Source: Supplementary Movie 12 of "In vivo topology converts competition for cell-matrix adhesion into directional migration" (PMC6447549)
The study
The authors use Xenopus laevis cephalic neural crest cells to ask how cells integrate two secreted signals, Sdf1 and class 3 semaphorins, with the extracellular matrix.

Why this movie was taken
It tests drugs acting on adhesion or actin in explants cultured with Sema3A. Neural crest explants are filmed in transmitted light, with no fluorescent marker. Four columns, labelled left to right: fibronectin; fibronectin + sema3A; fibronectin + sema3A + Mn; fibronectin + sema3A + Mn + CuE. The three rows appear to be separate examples of each condition. Sema3A is at 60 ng/mL; Mn (manganese, an integrin activator; 2 mM in the matching figure) and CuE (cucurbitacin E, an actin microfilament stabiliser; 1 nM in the related assays) are added in solution. 10X objective, 1 picture every 3 min, 8 h; no running clock or scale bar is visible in the frames supplied. The file opens with a title card that overlaps the images.

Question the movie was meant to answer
How does the area covered by the explants, and the separation of their cells, change over time in each condition?

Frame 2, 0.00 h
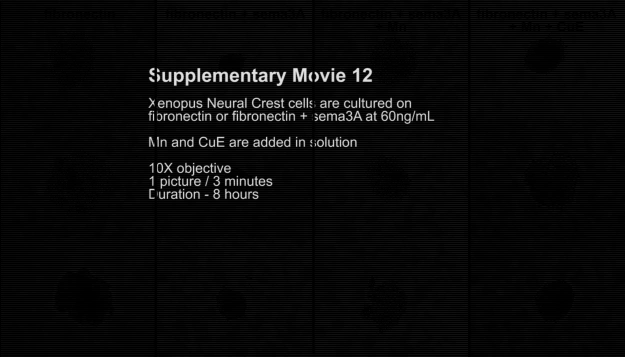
Cephalic neural crest cells from Xenopus, explanted as a cohesive cluster, attach to fibronectin mainly through integrins, in particular α5β1. Known from other work, edge cells push out actin-based protrusions, grip the matrix and pull, while contact inhibition of locomotion and weakening cell-cell adhesion let the sheet spread and shed single cells. Sema3A, sensed through neuropilin-plexin receptors, generally opposes this by lowering integrin activity and Rac-driven protrusion, and in embryos it helps mark territory the crest avoids.

The experiment asks which deficit limits cells on Sema3A. Manganese holds integrins in their high-affinity state, bypassing the signals that normally activate them from inside the cell; cucurbitacin E stabilises filaments against depolymerisation. If adhesion alone were limiting, manganese should restore both spreading and separation; if actin turnover or stability also matters, adding CuE should change the outcome.

For now the explants are barely readable behind the title card, showing only as dark patches where the tissue absorbs or scatters light. The Sema3A clusters look small and compact, whereas some fibronectin and manganese explants seem broader with grainy margins, so they may already be attaching. Starting sizes probably differ too, so each explant is best judged against its own beginning.

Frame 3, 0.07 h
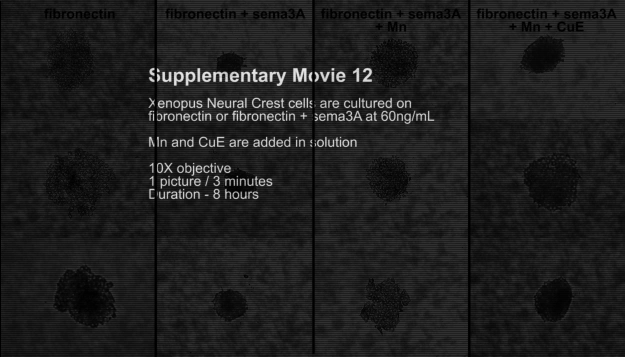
The explants have not visibly moved in these few minutes; the fading title card simply reveals the state in which filming caught them. That state suggests attachment was already under way. The fibronectin explants are broad, and two have loose, grainy margins where edge cells can be picked out, as expected once integrins grip the matrix and the cluster begins to flatten. The Sema3A explant that can be read clearly is small, round and dense, consistent with weak adhesion leaving cells piled together, though less starting tissue would look similar.

With manganese, the explants look paler and granular, with cells resolved nearly throughout and one margin lobed. They are probably thinner, as if activated integrins had let more cells reach the substrate. With CuE added, two explants remain dark and compact, while the third is broader with a loosened rim. This variation, plus unknown plating times and sizes, means no drug effect can yet be inferred.

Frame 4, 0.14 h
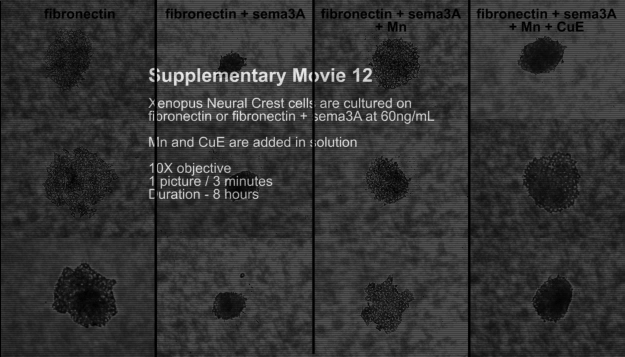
Over these few minutes no explant clearly gains ground and no cell clearly leaves its cluster, which fits spreading that depends on many rounds of protrusion, adhesion and traction rather than a single rapid step. Most of the apparent change is the title card fading.

The clearest Sema3A explant stays dense but becomes slightly flatter in outline, with short, fine spikes around its rim. Its edge cells therefore seem not to be inert. The spikes could be filopodia probing the fibronectin or retraction fibres left by a contracting edge, and 10X cannot separate these. If they are protrusions, Sema3A may be limiting their stable attachment more than their formation. A second Sema3A explant, partly hidden by text, is also dark and compact.

The third fibronectin explant shows resolved, rounded cells around a still opaque core, suggesting a thinner margin around piled-up tissue. The manganese and CuE explants keep their earlier character, so neither drug's effect can be judged yet.

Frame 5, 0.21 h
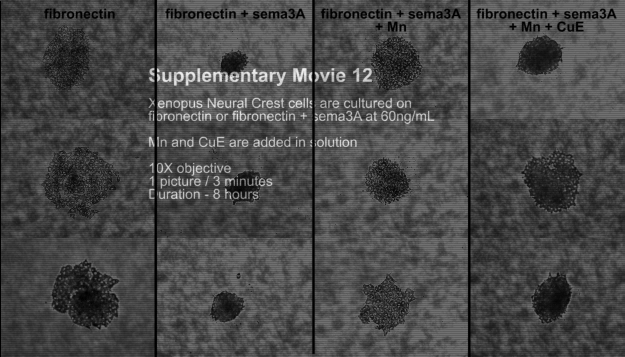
The edges of several explants are now being pulled into shape by their own cells. In the third fibronectin explant, part of the margin has drawn out into an angular lobe with a notch beside it, while the core stays opaque. Edge cells there probably grip the matrix and haul neighbours out of the pile unevenly, the notch marking where traction lags or cell contacts have yielded. The third manganese explant also becomes more star-shaped, its corners sharpening as if tension ran between a few well-anchored points.

The broad CuE explant loosens along one side, where cells are more distinct and a small gap opens inside the margin. Its cells can therefore still rearrange with both drugs present, although its two dark companions remain compact with short spikes.

The Sema3A clusters stay small and dense, without comparable lobes. No cells have clearly dispersed, and these single-explant differences do not yet establish a drug effect.

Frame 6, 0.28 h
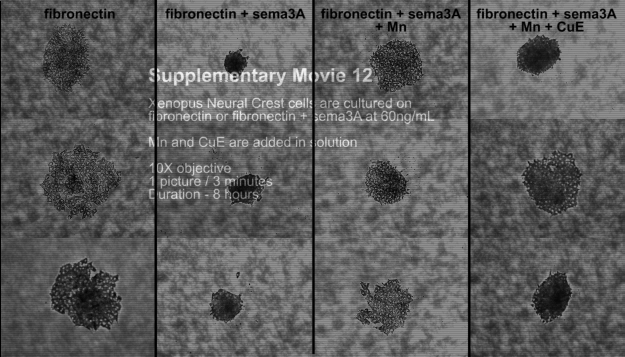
Cell-cell cohesion is now giving way locally in the third manganese explant. Its star-shaped margin has opened into clefts on one side, where a small group of cells sits out on a narrow arm, nearly separated from the sheet. Cells there probably grip the fibronectin firmly enough to pull against their neighbours until contacts yield, so integrin activation appears compatible with separation despite Sema3A. The change is quick for crawling alone, so recoil of tissue under tension may contribute. The other two manganese explants remain coherent.

The third fibronectin explant also keeps remodelling: its notch is now ragged, with a small gap near the rim.

The first Sema3A cluster becomes rounder, with a few projections left on one side, as if contraction outweighs its weak grip. The second gains irregular protrusions around its edge, so Sema3A does not abolish edge activity. The CuE explants barely change, and the gap in the broad one persists without widening clearly.

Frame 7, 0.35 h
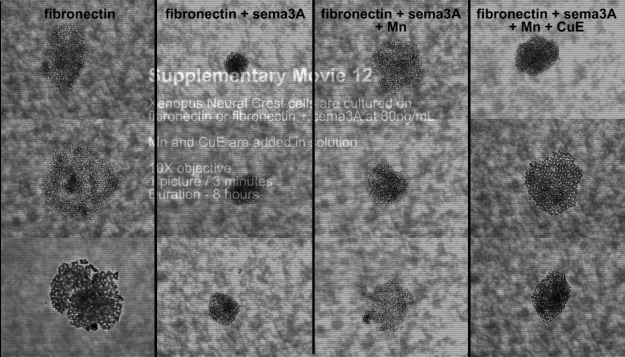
Most explants hold their ground over these four minutes, as expected while edge cells probe and regrip the matrix, but the third fibronectin explant is already creeping outward, covering about 5% more area. Its notch stays open, with a thin strand of cells leaning across the mouth, and a cell or two sits almost free at the rim, so traction there is starting to outpace cell contacts.

The broad CuE explant shows the opposite balance: individual cells can now be picked out across most of its formerly dark interior, yet its outline is no larger and its rim spikes are less distinct. Its cells may be flattening or rounding apart, but focus has shifted in several panels, so resolved cells alone do not demonstrate thinning or dispersal.

The first Sema3A cluster has lost its remaining visible projections and stays compact, as expected if weakly anchored protrusions retract. In the third manganese explant, the narrow arm still reaches out from the body and a dark clump hangs from a neighbouring corner, so the local pull on the sheet persists, although the blur hides how far the cells have parted.

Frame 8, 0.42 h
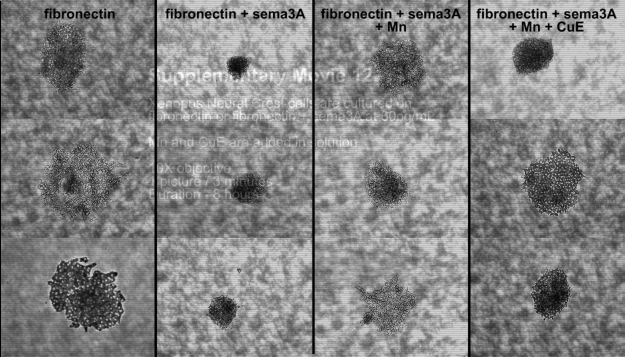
Edge cells in the third fibronectin explant are pulling their margin into separate lobes while the whole sheet keeps expanding slowly. The notch remains open, with a finger of cells along one side and short new projections on the opposite rim. Cells on either side probably grip the matrix and pull apart while the thick core holds them together; one small piece at the rim is nearly detached.

In the third manganese explant, a thin arm and pointed corners are visible while the body stays joined, which fits anchored cells under tension rather than completed separation.

With CuE, the broad explant has a more scalloped rim, as if edge cells were protruding individually, but it gains little area. The first remains dense and becomes more angular, perhaps contracting between a few attachments. Sema3A clusters remain compact, with small outline changes that show no net spreading. Differences among explants within each condition still outweigh any drug effect.

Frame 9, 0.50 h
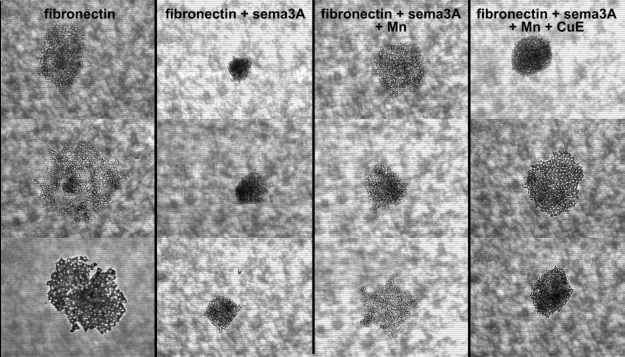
Fibronectin explants are thinning unevenly as their cells pull on the matrix. In the second, the sheet is pale between a few dense clumps and the margin extends into points, as if anchored edge cells were drawing neighbours out of the pile while some tissue stays stacked. In the third, the notch has become a clear cleft and nearby fingers have shortened, yet the sheet covers roughly a quarter more area than it did some twenty minutes ago. Protrusion there is steadily outrunning retraction, so spreading has begun before the cells separate.

All three Sema3A clusters can now be read without the title card, and all are small and dense. The third has become diamond-shaped with slightly drawn-out corners, and the first has short spikes again, so their edges still probe or hold at a few points without spreading. The third manganese explant keeps a sharp corner but has drawn in its narrow arm, so that anchor is weakening while the body stays joined. With CuE, the two dense explants remain compact and the broad one has a smoother rim, so the individual edge protrusions suggested last time did not persist.

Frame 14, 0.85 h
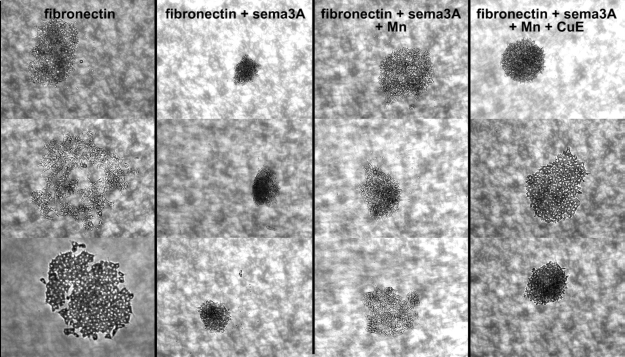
Fibronectin explants are now moving from flattening to spreading with early separation. The second has opened into an uneven ring: its cells have moved outward and gaps have appeared around a small residual clump, as expected if outward traction exceeds the strength of cell contacts once the pile is used up. In the third, the opaque core has resolved into individual cells and the area has grown, so stacked cells have probably reached the matrix. Its main notch has narrowed while another cleft opened, and a few cells sit almost free at the rim.

Sema3A clusters gain no comparable area. The second narrows into a dense crescent and shifts sideways, suggesting contraction or tilting on weak, uneven attachments; cells can still exert force without spreading.

With manganese, the third explant has lost its star-shaped arms and become blocky, so those anchors were not lasting, while the second tapers on one side. With CuE, the broad explant extends one corner, but the two dense ones round up. Neither drug group yet matches fibronectin's dispersal.

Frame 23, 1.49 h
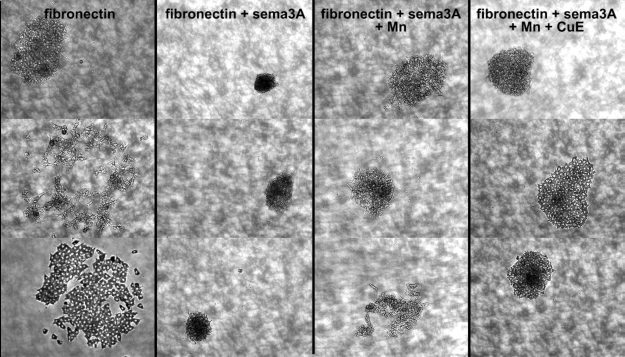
Cells in two fibronectin explants are now dispersing. The second explant's ring has broken into small groups and chains. The third sheds single cells at its rim while its main cleft widens and new gaps open inside, so traction is probably overcoming cell contacts, perhaps helped by contact repulsion. The first stays coherent.

The Sema3A clusters go the other way: the first and third become smaller, rounder and darker, and drift as units. Their cells probably pull mainly on one another, with too little grip to spread; the second's crescent has relaxed into a compact oval.

With manganese, the third explant breaks into ragged strands and a trailing arm, so separation is possible despite Sema3A. It gains little area, however, which suggests tearing under tension more than outward dispersal. The other two stay joined.

With CuE, all three remain cohesive. The broad one is drawn into a taper, and the third develops a paler rim around a dark core, probably an early flattening of its edge.

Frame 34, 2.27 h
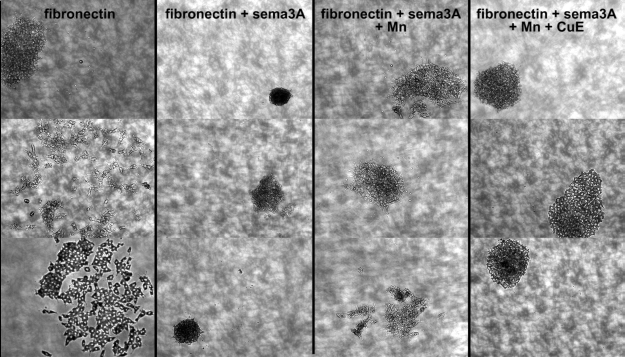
The fibronectin cells have largely traded cohesion for dispersal. The second explant is now mostly scattered single cells and small groups, and clefts have spread through the third until strands and elongated cells remain, so traction and probably contact repulsion keep outpacing adhesion. The first shifts as a coherent sheet past a stationary speck, so it can move without separating.

Two Sema3A clusters stay dense and round; the third also moves relative to nearby debris that stays put. The second becomes angular and, on one side, a small group of cells peels away until it is almost free. A few cells can therefore escape Sema3A's cohesion early, probably where contacts are weak, without the main mass spreading.

With manganese, the third explant's arm separates into clumps and a few apparently single cells lie outside the main mass, while the first sheds small groups from one margin and becomes crescent-shaped. Loss of cohesion now affects two explants; most cells leave in groups, probably torn along weak contacts between adherent regions.

With CuE, all three remain whole. The third looks less piled at its core without growing much, consistent with modest flattening but not dispersal.

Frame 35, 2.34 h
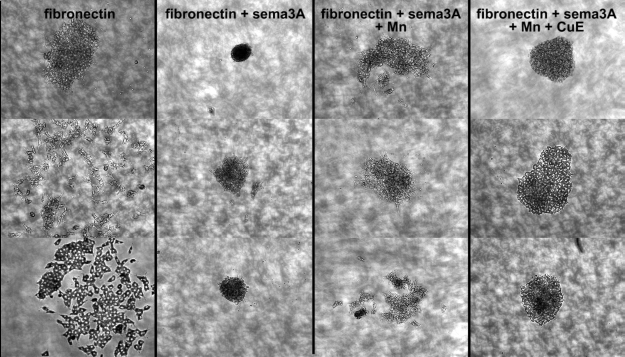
Most of the apparent travel in these few minutes is not migration: the first fibronectin explant and its neighbouring speck jump together by the same distance, so several fields were recentred.

Within the fields, the biology changes little. The third fibronectin explant keeps its strands and elongated single cells, with contacts at the rim still rearranging. Sema3A clusters stay compact, and the small group that was peeling from the second now lies clear of it. Its cells stay together after leaving, so the contacts that failed were those to the main mass, not those within the group.

With manganese, the first explant now comes fully into view as an arch with an arm and a small cell group in its hollow, and the third's pieces remain close by. This fits local loss of cohesion without far-reaching dispersal. With CuE, all three stay whole. The second shows two broad lobes, while the third keeps a dark, probably stacked core within a paler rim, so any flattening is incomplete.

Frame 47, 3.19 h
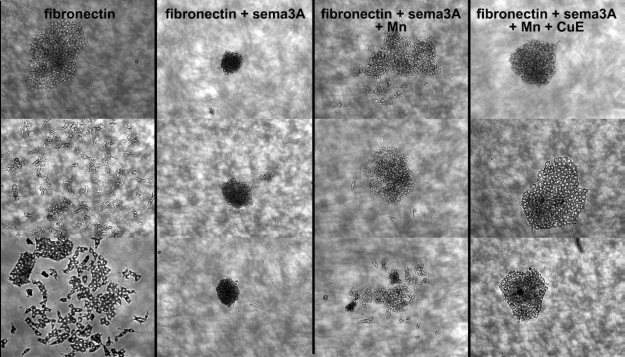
Cohesion and spreading are now coming apart as separate properties. With CuE, the second explant fills the waist between its two lobes and broadens into a pale sheet of resolved cells, covering about a fifth more area, yet sheds none. Its cells probably grip fibronectin well enough to flatten while their contacts hold. The third thins around its dark core and turns angular; the first barely grows.

With manganese alone, the first explant's arch breaks into lobes with small groups scattered beyond them, and the third loosens into smaller groups and apparent single cells. This looks more like outward dispersal than the tearing I proposed earlier. The second broadens slightly and stays largely whole, with a few cells outside its rim.

On fibronectin, the third explant's strands keep breaking while two dense blocks persist, so cohesion is lost unevenly; the first loosens at its rim.

Sema3A clusters stay compact. The first shifts against a stationary speck and the second parts further from its shed group, so they go on moving as units: a grip too weak for spreading still permits displacement.

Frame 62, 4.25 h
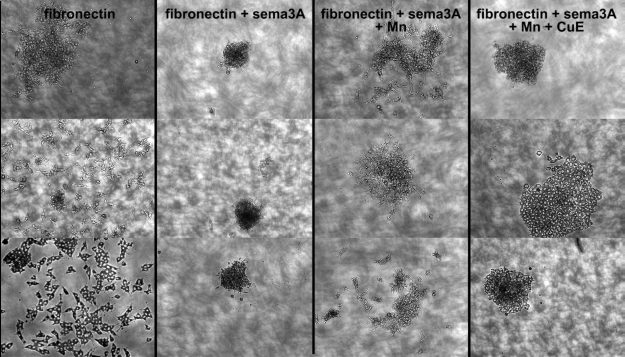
The Sema3A clusters are beginning to grip the fibronectin, so their inhibition is incomplete. The third changes from a smooth, dense ball to an angular cluster with rim spikes that build up over the hour, with a few cells lying just outside; the first becomes grainier as cells resolve, and both begin to cover more ground. The second keeps moving away from its shed group, which thins into a pale patch, suggesting that these cells can flatten once freed from the pile. Sema3A signalling may be weakening or adhesion slowly accumulating; the movie cannot separate these.

With manganese, the second explant broadens and frays around its rim, and the third's groups spread further apart. The first remains broken into connected lobes and outlying groups.

With CuE, the second explant keeps broadening, then opens a cleft and loosens cells at one edge late on, so its cohesion is delayed in yielding rather than fixed. The others develop ragged rims but remain whole.

On fibronectin, most of the third explant becomes separated cells and small groups, but one dense block at its margin persists and another only partly breaks up, so some contacts still outlast traction. The first sheds more from its margin.

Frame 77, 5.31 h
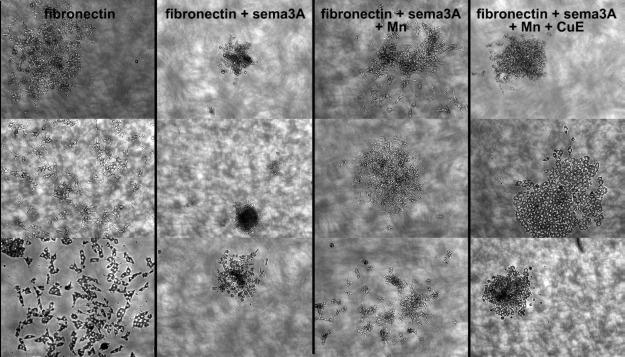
Sema3A is now delaying dispersal more than blocking it, at least in two of its three explants. The third loosens steadily over the hour: its spiky rim gives way to separate cells around a shrinking dark core, and the area it covers nearly doubles. The first becomes star-shaped with cells at its tips and spreads more modestly, while the second stays a dense ball. Once edge cells grip, they probably draw neighbours out of the pile, so small differences in attachment could set when each escapes. Receptor desensitisation or ligand loss could also contribute.

With manganese, the second explant broadens into a pale, frayed disc, and the others scatter into smaller groups, supporting earlier recovery of both spreading and separation.

With CuE, the second explant's cleft deepens beside a lobe while cells stream from its far edge. The others shed only a few cells, and the third keeps its core.

On fibronectin, the second explant's residual clump finally loosens. In the third, elongated cells keep meeting and parting, while one dense block still persists.

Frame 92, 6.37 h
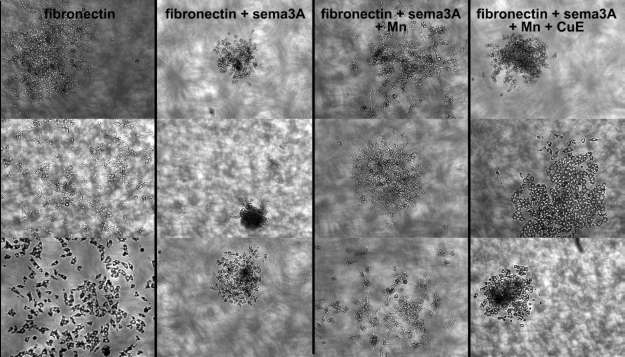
Sema3A explants are now giving up cohesion in all three cases, and in two of them separation and spreading advance together. The third's dark core progressively resolves into single cells while its outline widens only slightly; the first's star opens into a loose cluster covering about half as much ground again. The second, a smooth ball until now, pushes out a tuft of cells on one side that lengthens late in the hour. Escape probably begins where a few cells first grip and pull neighbours loose. The freed cells still stay near their cluster, so Sema3A may continue to restrain traction or persistence after contacts yield.

With manganese, the first and third explants' groups loosen into more evenly scattered cells, while the second stays a frayed disc with little further growth.

With CuE, the second explant's sheet frays: its upper lobe breaks into loose cells and gaps open along its margin. The others shed more cells around dense cores, so separation remains slower than with manganese alone.

On fibronectin, the third explant's remaining block breaks up, and many cells look shorter and more compact, perhaps from weaker spreading or division.

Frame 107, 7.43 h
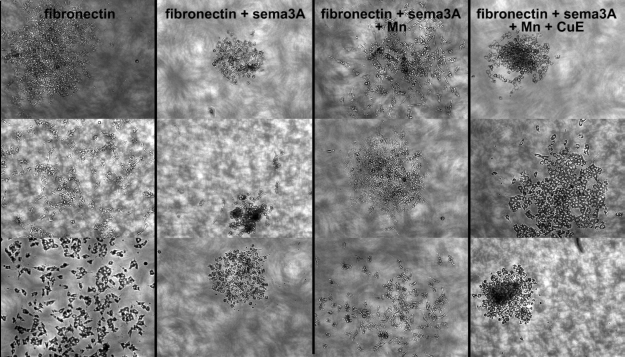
The last dense Sema3A explant now breaks its own cohesion. In the second, the one-sided tuft gives way to short arms around the ball, and late in the hour the mass splits into clumps and loose cells that stay close by. Anchored cells at several points probably pull the pile apart. The third largely loses its core and becomes a round disc of fairly evenly spaced cells, and the first opens similarly. Such spacing fits contact repulsion. Both widen by a further fifth or so and now cover about three to four times their starting area, but as bounded discs without far-ranging cells, so outward migration still lags behind separation.

With manganese, the first and third explants scatter further, while the second's disc hardly changes: activated integrins permit dispersal without ensuring it.

With CuE, the second explant keeps fraying at its upper edge, but the others retain dark cores inside loosened rims, now more cohesive than the two open Sema3A explants. Stabilised actin may slow the remodelling needed to escape, though thicker starting tissue could contribute.

On fibronectin, the third explant's cells fill the field more evenly, in small, shifting groups.

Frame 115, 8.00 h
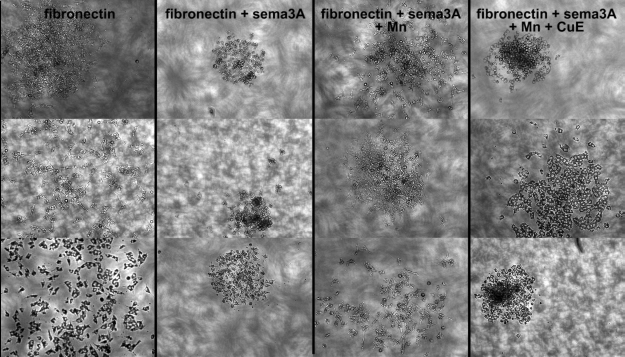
The second Sema3A explant is still working against its own cohesion, and its break-up proves partly reversible. Its clumps draw back into one dense mass with loose cells on one side, then open again into grainier tissue by the end. Traction at the few gripping sites probably only just exceeds cell contacts. The other two Sema3A explants remain loose discs whose spreading has now nearly stopped, after reaching about three to four times their starting area; the third loses the last of its dark centre. Their cells have separated and covered new ground, but they have not scattered far.

With manganese, the first and third explants remain widely scattered and the second stays a frayed disc, so activated integrins favour coverage, though unevenly. With CuE, the second explant opens more gaps and sheds cells, whereas the other two keep dense cores ringed by loose cells; this fits stabilised actin slowing escape, but initial thickness remains a confounder.

On fibronectin, the third explant's cells keep regrouping and parting, showing that their contacts are now transient.

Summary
Neural crest cells disperse when integrin-based grip and actin-driven traction overcome cell contacts, probably helped by contact repulsion. On fibronectin, explants flattened early; the third grew steadily from the start, by about two-thirds in the first 0.85 h. The second opened by 0.85 h and was in groups and chains by 1.49 h; the third was mostly strands and separate cells by 4.25 h, but the first loosened more slowly. Sema3A clusters stayed dense and hardly expanded until about 4 h, though they drifted as units and one shed a small group near 2 h; then they began to loosen. By 8.00 h two were loose discs covering about three to four times their small starting areas, without filling the field, and the third was partly broken up. With manganese, two explants tore or shed groups from about 1.1–2.3 h and later scattered widely, while one became a frayed disc. With CuE added, one explant broadened by 3.19 h and frayed after about 4 h; two kept dense cores to the end. Sema3A therefore mainly delayed dispersal here, and manganese advanced it.

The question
The movie answers this partly. Covered area and separation rose early on fibronectin (1.49 h, 4.25 h). With Sema3A both stayed low until about 4 h, then rose (8.00 h). Manganese brought separation forward and gave wide coverage in two of three explants (4.25 h, 8.00 h). Adding CuE gave no visible further gain: area increased modestly in two explants and more in the second, with separation slower than with manganese alone. Only three explants per condition, unequal starting size and thickness, recentred fields and cells leaving the frame prevent firm measurement. Without CuE-alone or drug-only controls, its own effect cannot be isolated.

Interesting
First, Sema3A clusters escaped late, after about 4 h. Receptor desensitisation, ligand loss or accumulating matrix adhesion could explain this. The delay is clear here, its cause unknown, and it is not universal: in two other movies of this study, explants at the same dose kept dense masses to 8 h, though some shed cells. The study's other movies describe Sema3A as coated on the dish, so plating fresh explants on coatings aged for 4 h, and measuring surface neuropilin and active integrin over time, would help separate loss of ligand from adaptation of the cells.

Second, two escaped Sema3A clusters formed fairly evenly spaced discs instead of scattering. Contact repulsion may persist while persistence or traction stays weak, though small clusters also have less crowding to drive them outward. I am moderately sure of the pattern. Tracking labelled cells from size-matched explants, with collision assays and traction microscopy, would test this.

Third, the second CuE explant broadened as a sheet before its cells separated, so flattening can precede loss of cohesion. Stabilised actin might strengthen contacts or slow their remodelling, but this is one explant and I am unsure. CuE with and without manganese, on size-matched explants, with cadherin and actin imaging, would test it.

